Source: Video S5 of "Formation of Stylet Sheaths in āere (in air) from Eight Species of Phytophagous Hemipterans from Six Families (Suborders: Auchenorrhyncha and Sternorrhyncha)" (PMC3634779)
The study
In plants, these insects push a bundle of needle-like stylets into the tissue and secrete saliva that hardens around it as a stylet sheath. The authors cage psyllids, aphids, whiteflies, sharpshooters, mealybugs and scale insects in small dishes closed by a single thin membrane, with no plant or liquid diet, and use light and electron microscopy to examine what happens when they probe it.

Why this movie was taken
It is the mealybug example. A single Ferrisia virgata (striped mealybug, from a laboratory colony) is filmed at clear kitchen plastic wrap; beyond the wrap there is only air. The paper lists stereomicroscopy and inverted light microscopy for this video; no stain or fluorescent marker is mentioned. The filmed event covers about 17 min of real time, followed by light micrographs. The file opens with a title card and ends with a credit card. Frame interval and scale are not stated.

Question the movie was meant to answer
What do the mealybug's stylets and body do when it probes a membrane with only air behind it, and what, if anything, is deposited there?

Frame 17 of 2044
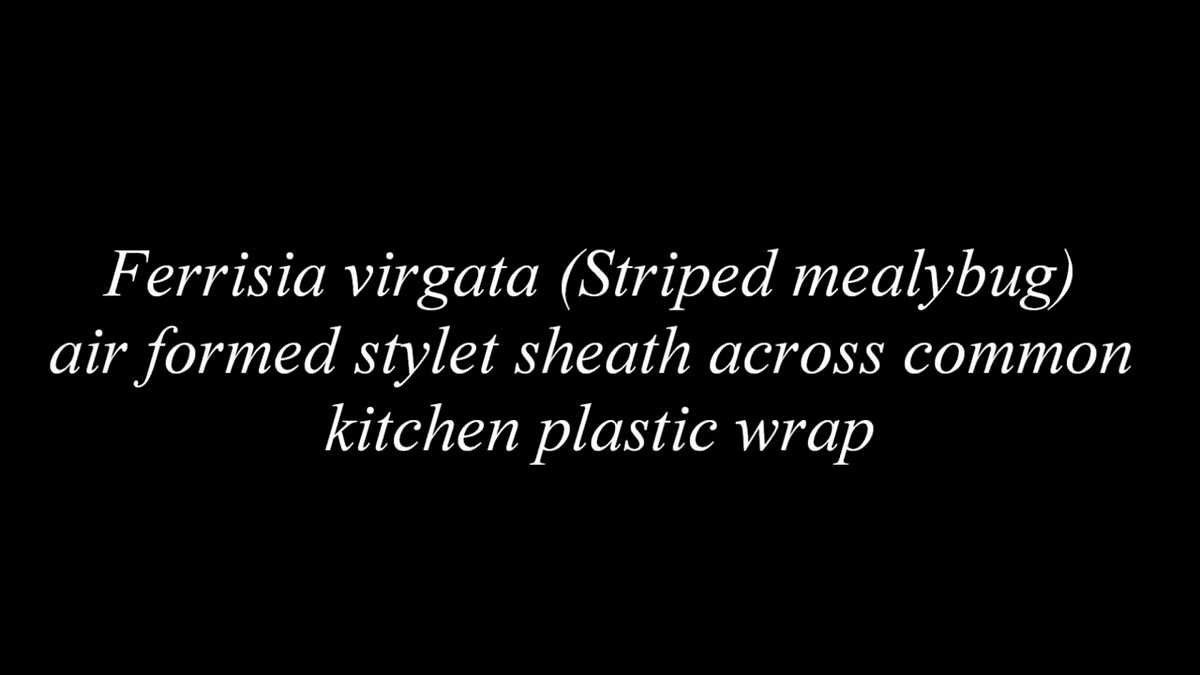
The mealybug feeds through a bundle of four hair-thin stylets, two mandibular stylets flanking two maxillary ones that interlock to form a food canal and a salivary canal. In mealybugs generally, the bundle is far longer than the short labium that guides it, and its slack lies looped in an internal pouch, the crumena. Protractor muscles push the stylets out in short strokes while the labium grips and steers them, and a salivary pump drives saliva to the tip. In plants, one kind of saliva gels quickly around the advancing bundle as a sheath, thought to brace the stylets and seal the wound on the way to the phloem; a watery saliva is released separately.

Plastic wrap with only air beyond it removes plant walls, sap and chemical cues. If the insect still probes and leaves a solid sheath, then contact with the membrane is enough to trigger probing, and the saliva can set and take shape without plant material or a surrounding liquid. The animal's own movements would then do much of the shaping.

No insect is visible yet, so its state is unknown. The title card's "air formed stylet sheath" is the authors' conclusion, which later frames must support.

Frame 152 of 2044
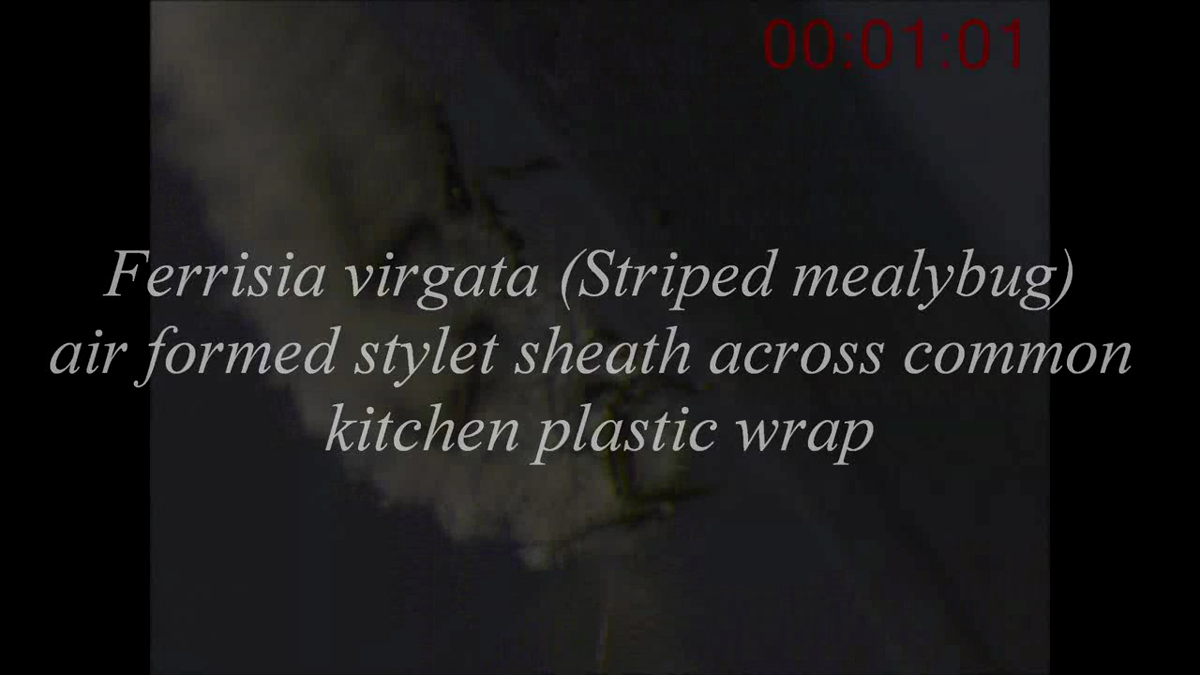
The mealybug is now in view at the membrane, its body coated in pale, mealy wax. In mealybugs generally, epidermal gland pores secrete this wax, which slows water loss and keeps sticky honeydew off the cuticle. Thin dark appendages, legs and probably an antenna, project from the margin of the body, so at least some of them are spread rather than tucked under it.

A very fine thread runs away from the tapered end of the body. It could be the stylet bundle, already through the wrap and into air, or a sheath around it. It could also be one of the long glassy wax filaments that *F. virgata* grows over its body, and the faded-in image is too dim to decide. Lengthening, retraction or bending from a fixed puncture would point to stylets. The clock reads 00:01:01, probably about a minute in, but a single view of the insect shows no movement or secretion yet.

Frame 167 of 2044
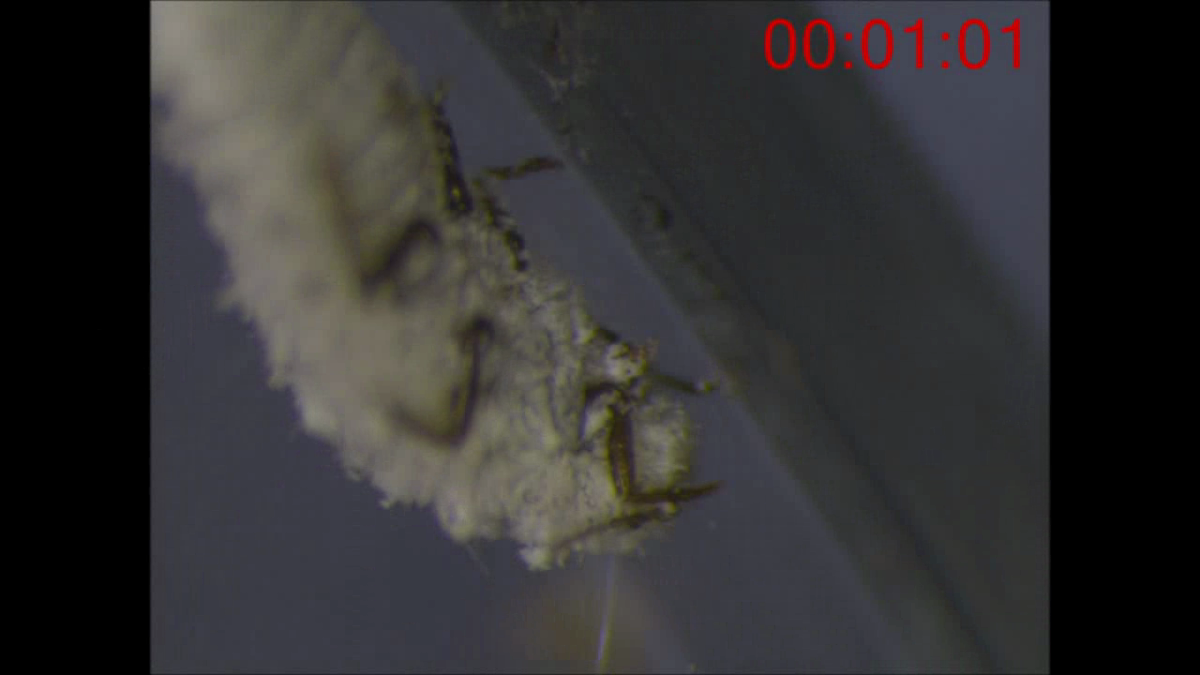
The mealybug holds still, and its stylets make no visible stroke here. The clock stays at 00:01:01 while the picture brightens, so this is too brief a view to tell rest from probing.

The clearer view shows jointed, bent legs lying across the waxy body as well as projecting from its edge, so we are probably looking at the underside or flank. Between the bases of the front legs a pale, wax-coated lump carries a darker tapering tip that points away from the body. This is where a mealybug's labium arises, so it is probably the labium, and any stylet or sheath should emerge from its tip. I cannot yet resolve one there, nor a puncture in the wrap.

The long thread at the narrow end starts from the body margin and not from this tip. It looks glassy and smooth, without a lumpy coat or droplet, and fits one of this species' wax filaments better than a stylet bundle.

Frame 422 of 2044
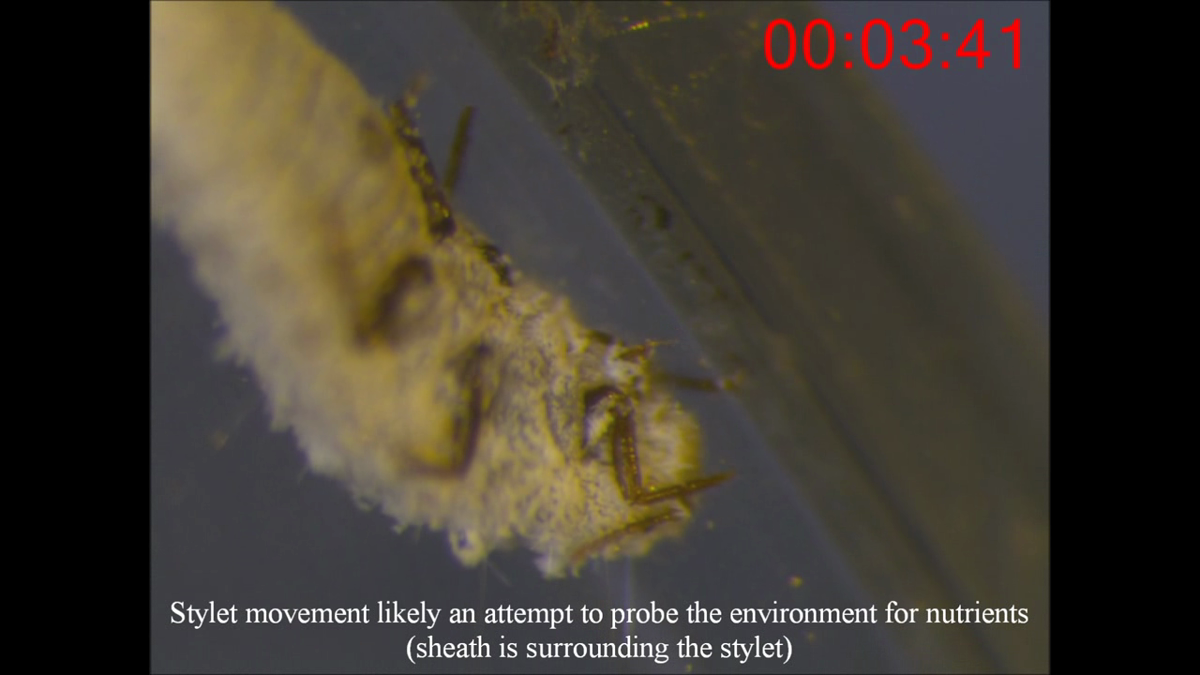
The mealybug now holds a stylet and young sheath out in the air. A thin projection emerges from the tip of the probable labium, short and barely resolved between 00:01:01 and 00:01:06. After the film skips to 00:03:36 it is clearly longer and thicker, so it probably grew during the gap, although the changed lighting also makes it easier to see.

From then on the projection swings from side to side about its base, through some 30 to 40 degrees, curving as it goes and returning about every 1.6 seconds. Its base stays fixed and the trunk keeps no such rhythm, so the motion probably comes from the stylets or the labial tip. A single unbranched thread bending as one fits the caption's stylet surrounded by sheath. It would also fit a coat of saliva still soft enough to bend. "Searching for nutrients" is the authors' inference, but sweeping an open space is what a probing stylet meeting no resistance might do.

The labium and head stay put while one flank leg, stretched out before the cut, is raised more steeply after it. A steady stance gives the stylet muscles a fixed platform. The separate long threads at the head margin are probably wax.

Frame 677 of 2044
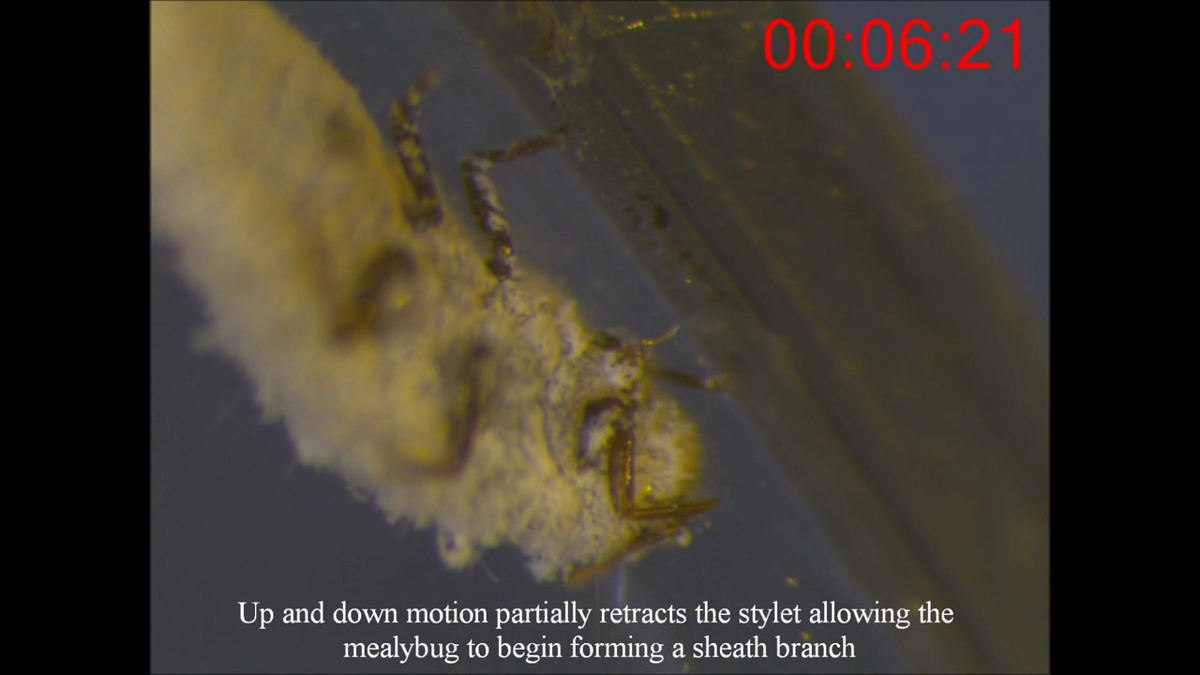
The mealybug's sheath acquires its first branch. Up to 00:03:45 the projection from the labial tip ends in a single point as it swings. When the film resumes at 00:06:16 its far end carries two short prongs, so the fork formed within those two and a half minutes. The likeliest cause is that the stylets pulled back a short way inside the gelled saliva and pushed out again at a new angle, as sheath feeders do in plants. The withdrawal itself fell in the cut.

The forked sheath keeps swinging about its base through roughly 30 degrees, every 1.6 seconds or so, and both prongs travel together and keep their shape. The coat has therefore set enough at the tip to hold a fork, while the stem still bends. The caption credits an "up and down motion" with partly withdrawing the stylets; the swing is visible here, but a stroke along the sheath is not.

The labium hardly shifts while the insect resets a flank leg across the cut, its bent tip now reaching the neighbouring band, perhaps for a better foothold. The trunk behind moves a little, so the mouthparts look engaged.

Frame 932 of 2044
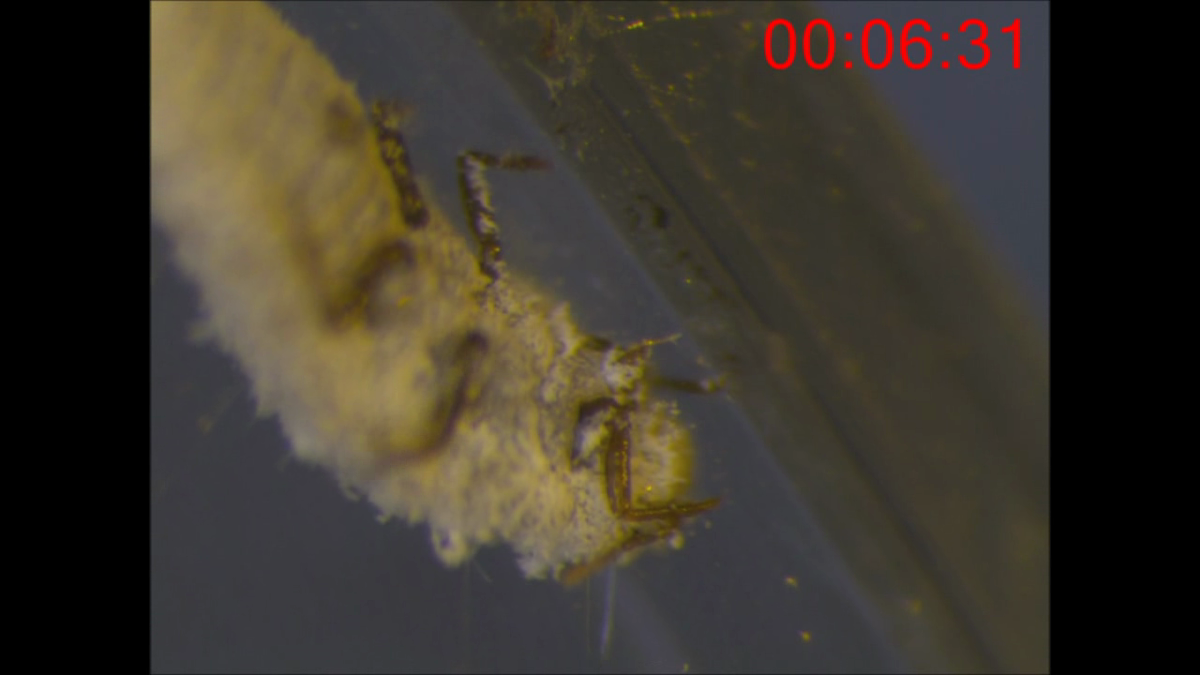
The mealybug keeps its labium almost still while its trunk rocks and the forked sheath goes on swinging. Over the first four seconds or so the trunk eases away from the adjacent band, then it swings partly back at about 00:06:29; by 00:06:31 one flank leg has drawn its tip back. An insect pivoting on engaged mouthparts would move this way, and the body lean may be part of the caption's "up and down motion".

The sheath's own motion is quicker than these leans, so it is not simply carried by the trunk. Its swing shrinks, from about 30 degrees at first to nearer 20, and the fork keeps its shape. Setting saliva could be stiffening the stem; alternatively the stylets no longer reach as far along it.

A second sign favours some withdrawal. The tint of tanned cuticle, probably the stylets showing through the coat, weakens in the outer stem while staying as strong near the labium. That fits stylets being drawn slowly back toward the base, although their tips cannot be seen. No new prong appears yet. The threads at the head margin do not share this motion and are probably wax.

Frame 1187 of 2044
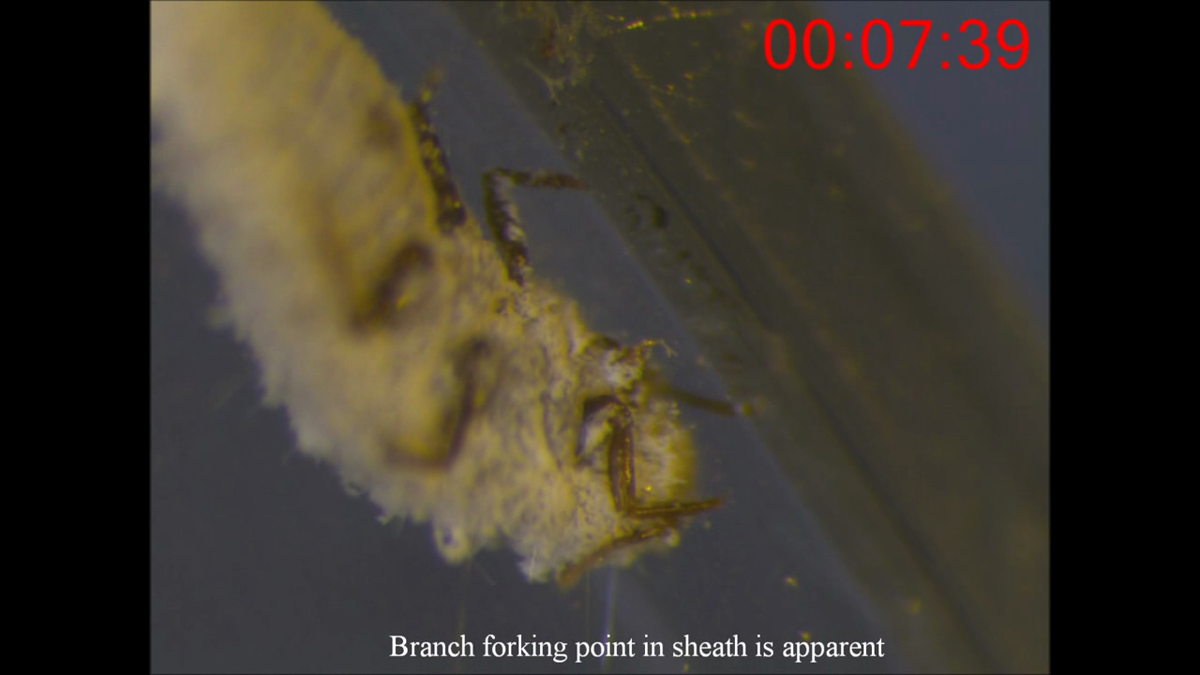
The mealybug is changing course: its first, forked sheath branch is pushed aside at a new bend partway along. Up to 00:06:40 the swing of the sheath dwindles to about 10 to 15 degrees, and the tint that probably marks the stylets fades further from the outer stem, as if they were withdrawing. By 00:06:56 the forked piece has tipped to the side, and by 00:07:38 it stands out at a sharp angle from the inner stem, still two-pronged. Two cuts, from 00:06:40 to 00:06:55 and from 00:06:56 to 00:07:38, hide most of the change.

This is probably the branch point the caption reports. The stylets seem to have backed out of the old branch to this bend, leaving a hollow, flexible twig, and may be starting a new path. A faint fleck straight ahead of the inner stem could be its tip.

Meanwhile the trunk first dips away from the adjacent band for about two seconds, then swings toward it, furthest at 00:06:55, while the labium shifts only slightly. The turn may help to re-aim the stylets. A straight thread beside the flank brightens and fades without growing, as a wax filament catching light would.

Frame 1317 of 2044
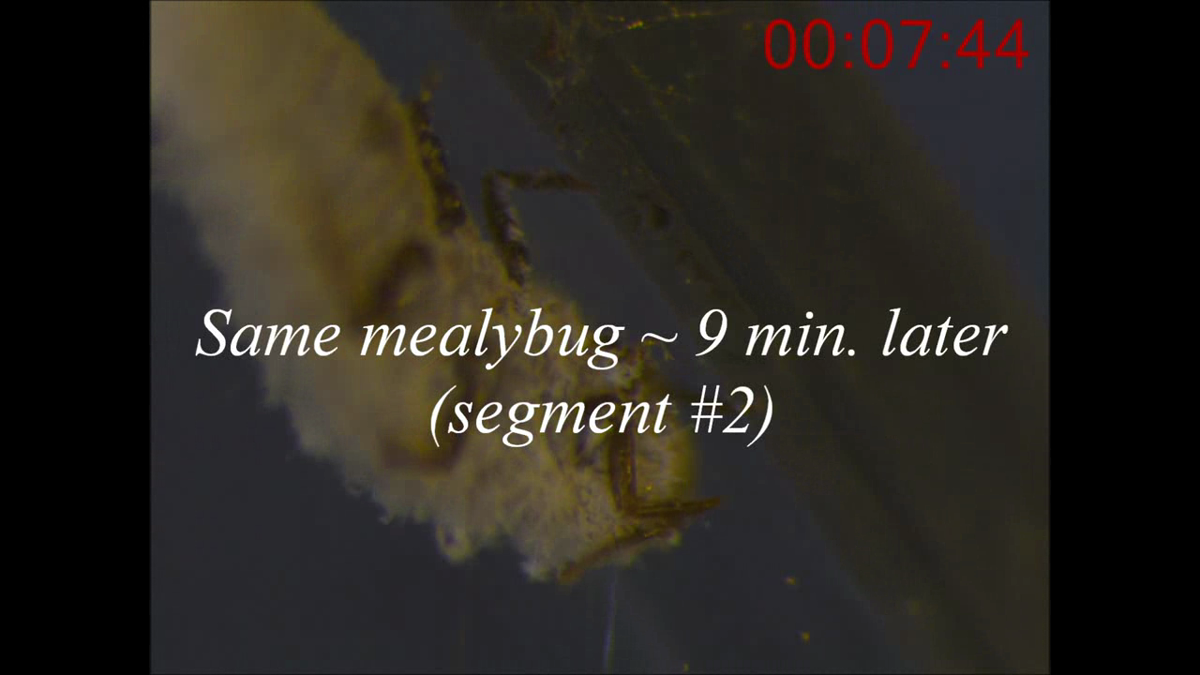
The mealybug holds the stance it reached after its swing, and its sheath now shows a settled branch point. The labium, trunk and flank leg keep their places for about five seconds. From the labial tip the inner stem runs straight, then the first, two-pronged branch stands off to the side at a sharp angle, as the fork caption says.

The side branch still trembles by a few degrees, but it no longer sweeps widely and does not straighten back into line. It behaves as a set twig hinged at the bend. If the stylets had returned along it, it should have swung back in line, so they are probably now behind the bend or in a new path. The faint fleck straight ahead of the inner stem stays where it was, and could be that path's tip, but no thread joins it clearly and it does not visibly advance.

A braced, quiet body with small movements at the mouthparts fits continued probing powered from inside the head.

The film now skips about nine minutes, time enough for more branches if the animal keeps probing.

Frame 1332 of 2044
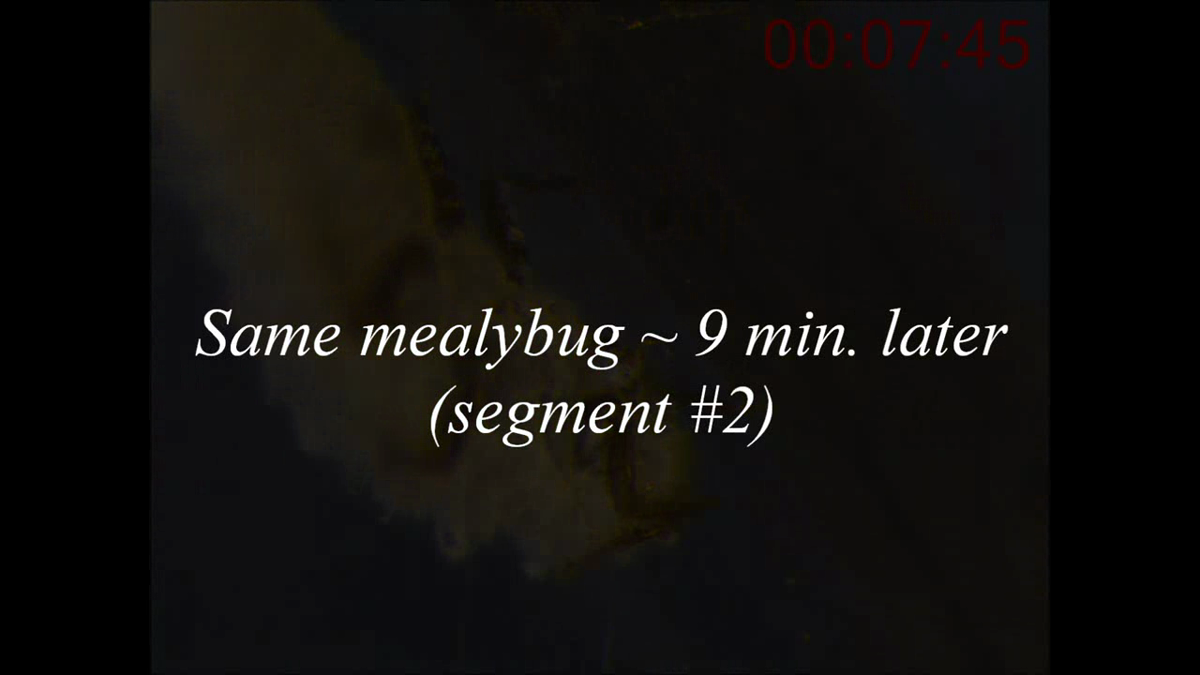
The mealybug keeps its braced stance through this last second of the segment, from 00:07:44 to 00:07:45. The trunk, the flank leg bent toward the adjacent band and the limbs around the head all hold their places for as long as they can be made out. The sheath at the labial tip is lost only because the picture fades to black and title lettering crosses the view, so its disappearance is not a stylet being withdrawn. Nothing here adds evidence for secretion or for a further branch.

The coming gap is a useful test. In plants, sheath saliva generally gels soon after it leaves the stylets, so the forked side branch should still be there in the next segment, about nine minutes on. If the same forked branch stands at the labial tip with new ones beside it, the insect has probably kept to one puncture and added paths from inside the same sheath. A fresh, unbranched thread would point instead to a new probe.

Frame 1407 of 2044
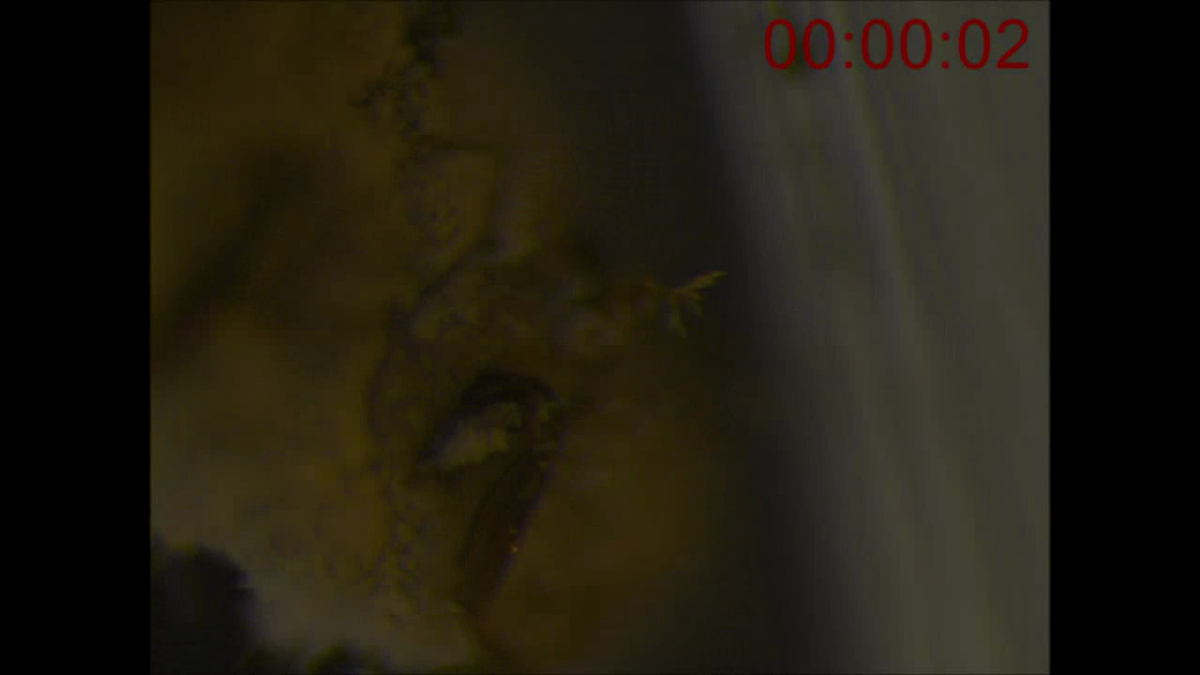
The mealybug now carries a many-branched sheath at its mouthparts. In this closer view, about nine minutes on by the caption and with the clock restarted, a small tuft juts from the labial region into the space before the pale band and divides into several short, tapering prongs. At 00:07:45 the sheath had one forked side branch. A branch forked near its end is again present, at one edge of the tuft, with additional prongs beside it. So the insect probably stayed at the same puncture and added new paths to the sheath it had already begun.

Gelled saliva could take that form if the stylets repeatedly pulled partway back and pushed out at new angles, each leaving a hardened finger. Prongs holding their shape with no plant tissue around them mean the saliva sets in air. The new branches were laid down within the cut, so their order and the strokes that made them are unseen. A bent leg lies in focus nearby, and the picture is still dim as it fades in.

